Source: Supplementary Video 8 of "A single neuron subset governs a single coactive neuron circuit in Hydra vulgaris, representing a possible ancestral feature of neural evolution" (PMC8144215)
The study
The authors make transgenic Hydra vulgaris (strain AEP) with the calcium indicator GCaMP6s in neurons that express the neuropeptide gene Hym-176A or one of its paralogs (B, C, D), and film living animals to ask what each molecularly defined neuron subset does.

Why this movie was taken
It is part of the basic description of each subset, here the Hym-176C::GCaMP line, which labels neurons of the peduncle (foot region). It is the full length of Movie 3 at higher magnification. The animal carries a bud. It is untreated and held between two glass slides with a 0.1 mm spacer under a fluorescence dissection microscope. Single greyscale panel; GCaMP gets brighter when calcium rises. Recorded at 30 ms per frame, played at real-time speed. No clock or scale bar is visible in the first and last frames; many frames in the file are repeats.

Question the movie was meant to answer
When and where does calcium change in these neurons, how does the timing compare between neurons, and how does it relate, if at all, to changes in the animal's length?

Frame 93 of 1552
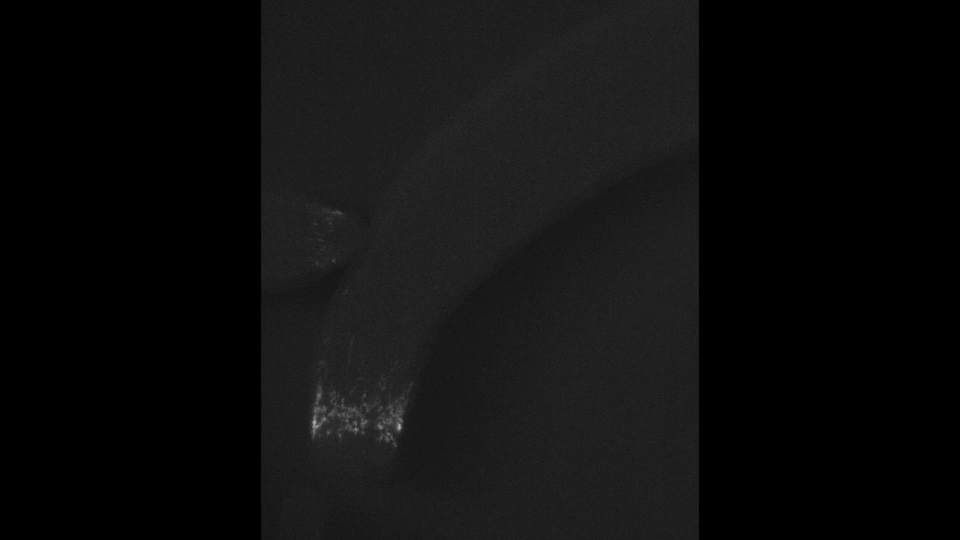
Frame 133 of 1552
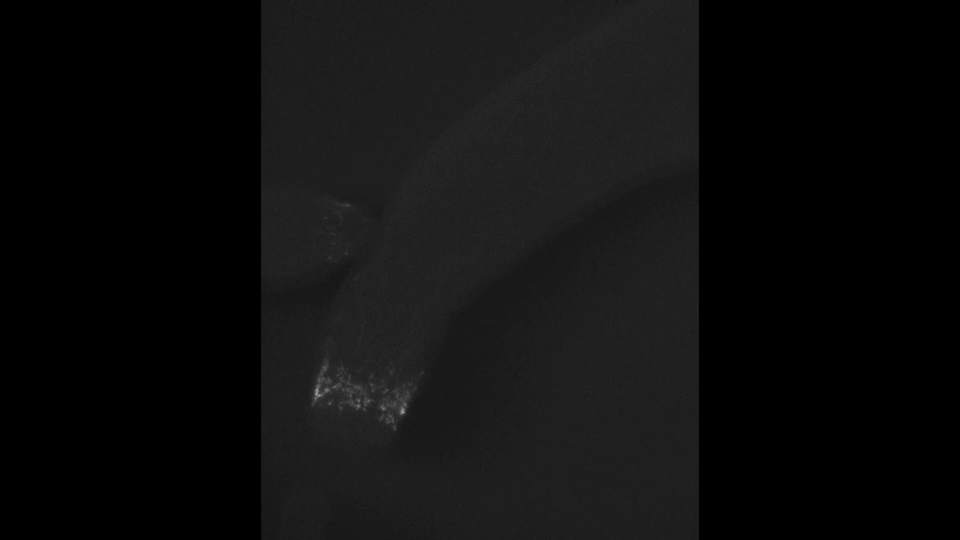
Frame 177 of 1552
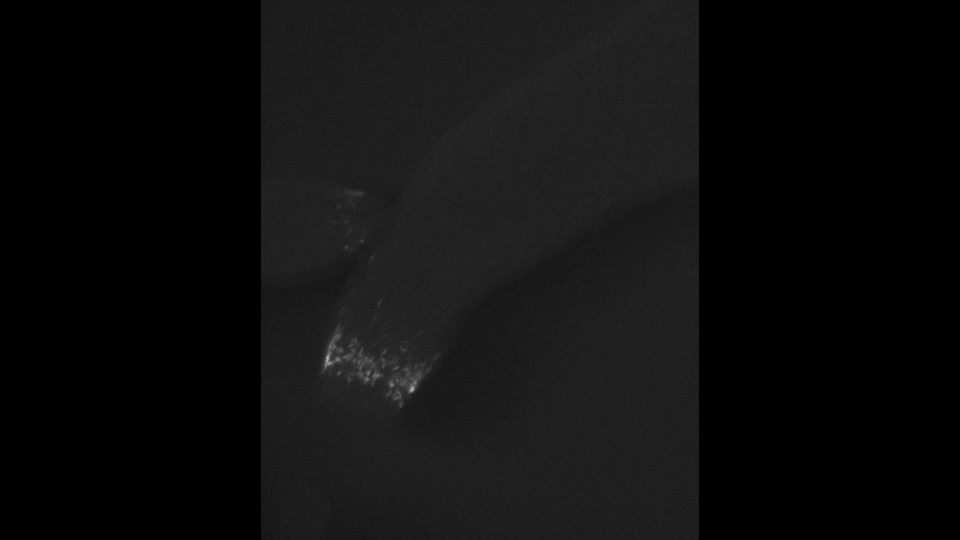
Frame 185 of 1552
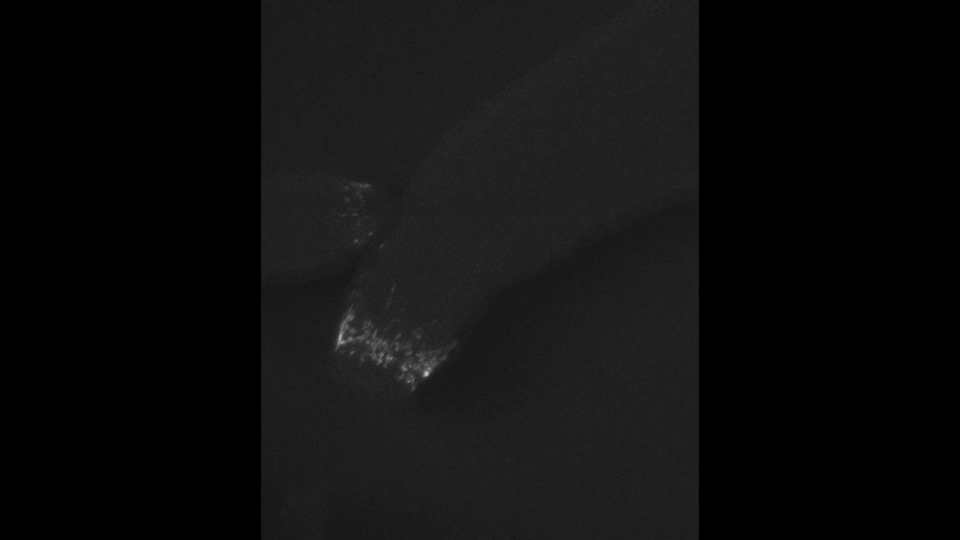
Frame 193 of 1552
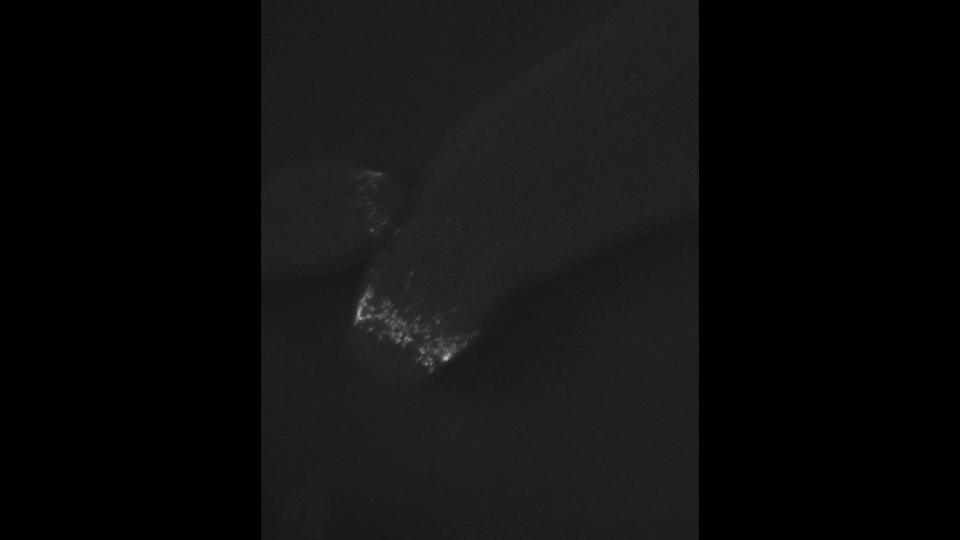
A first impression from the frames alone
Bud and parent share a burst envelope but not single pulses. Seen: the bud fires first, about 1.2 s before the parent's first event, and both networks start from near darkness. Individual pulses do not lock: the bud leads, lags, skips the parent's third, fifth and twelfth events, and fires nine times to the parent's twelve. Yet both trains speed up, are fastest at about 11-13 s, and slow down together (parent gaps 3 to 1.3 to nearly 7 s; bud gaps about 4.5 to 2 to 4.5 s). Known: contraction bursts in Hydra are usually separated by much longer quiet periods, so two independent bursts starting this close would be an unlikely coincidence. Inference: each network makes its own pulses, but something slower sets when both enter a burst. Candidates are a diffusible or hormonal signal, a weak neural link, epithelial conduction, a shared stimulus such as excitation light, or stretch. Because the bud fires first, it might even trigger the parent. This adds to the notes' two-pacemaker reading, which treated the overlap mainly as possible weak coupling.

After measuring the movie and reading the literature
Bud and parent burst overlap not generally shared
In one budding Hydra the foot neurons of bud and parent began bursts 1.4 s apart and slowed down together, but in a second animal the bud was already firing before its parent and kept pulsing for about 19 s after the parent stopped, so a shared burst controller is not supported.

The test that would decide this could not be run: long recordings of budded animals with known light history. The best available test, other budding animals in the same paper, came out against a shared burst controller.

What is seen. In this animal the bud's foot neurons fire 9 times and the parent's 12. The bud starts 1.4 s earlier, after about 10.5 s in which both are quiet. Nine of twelve parent pulses have a bud partner, at lags from -1.4 to +1.6 s; parent pulses 3, 6 and 12 have none, where the first reader named 3, 5 and 12. Locking is not significant, though with so few pulses weak coupling could hide. Both trains speed up and slow down. The observation therefore stands, for one animal.

What it does not show. The speed-up and slow-down is what a burst looks like: a different animal's published train, aligned to onset, correlates 0.90 with this parent and 0.79 with this bud, against 0.81 between bud and parent. Only the close onset is left, once.

Other animals. Movie 1 has a labelled bud. Its neurons are already bright while the parent is dark, and they fire four more times, over about 19 s, after the parent's last clear pulse, at nearly steady gaps of 3.8-4.9 s. Its middle stretch could not be tracked. In Movie 4 the bud gives no clear neuronal signal, but is already rounded before the parent fires, and re-extends as the parent's burst ends. So the tight onset is seen in 1 of 3 animals and the shared envelope in 1 of 2. One regularity survives: in 3 of 3 the bud is active or contracted before the parent starts. That may reflect when filming began, a common response to light, or frequent bud bursts; none was tested.

Cause. Independent generators 45%, common stimulus 25%, residual burst coupling 25%, mechanical 5%. Parent movement did not start the bud, because it came afterwards.

The paper. The authors state that bud neurons fire at different times from the parent and are independently regulated. Fig 1F and Supplementary Fig S2C plot these bud traces, including the common rise and fall; Fig 2G-I concerns the parent alone. A later study describes joint bud and parent contractions that give way to independent ones as buds mature (PMC13690700). What remains new is a pair of pulse timings, too few to carry the first reader's inference.

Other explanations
(1) Common stimulus, such as blue light or handling, with the bud reacting sooner: about 25%. For: bud first or already contracted in 3 of 3; the paper shows blue light excites Hym-176B neurons, with minutes of delay when attenuated. Against: no light step in the record; light history not given. (2) Residual parent-bud coupling of burst start ('dependent contraction', PMC13690700): about 25%. For: 1.4 s onset gap; in Movie 4 the bud re-extends as the parent burst ends. Against: Movie 1. (3) Mechanical: about 5%. Before the parent's first pulse the bud moved <=1.5 px and the parent foot only drifted; large parent movement came after. (4) Similar speed-up and slow-down as proof of shared control: rejected. The Hym-176D animal's published train aligned to onset correlates 0.90 with this parent and 0.79 with this bud, against 0.81 between them.

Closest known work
PMC8144215 (source, opened): pulse independence of bud and parent from this same animal, with the traces plotted. PMC13690700 (opened in passages): simultaneous bud-parent contractions are the only kind in early buds, then bud-only and parent-only ones take over. Same: joint and independent contractions in one pair. Differs: behaviour at 0.1 frame/s, and N1 (Hym-176) activity in attached buds only in some late TP6C buds, in single neurons. What is left as new: pulse times for one attached bud and parent with a 1.4 s onset gap, and one attached bud (Movie 1) outlasting its parent. PMC7452734 (passages): no attached-bud comparison found. PMC8324302: abstract only. Passano and McCullough not available.

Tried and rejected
My first draft favoured residual coupling at 50% before Movie 1 was measured; Movie 1 went against it. Also rejected: light-switch inside the record; glow bleed-through; parent movement as trigger; a tenth bud event at frame 1030; envelope likeness as evidence. Movie 1 traces contain tracking errors at 10.3-11.5 and 39-42 s in a check, and about 6-12 s; these stretches were not used. Brightness steps every 127 frames in Movies 1 and 3 are probably display scaling between file segments (inferred).

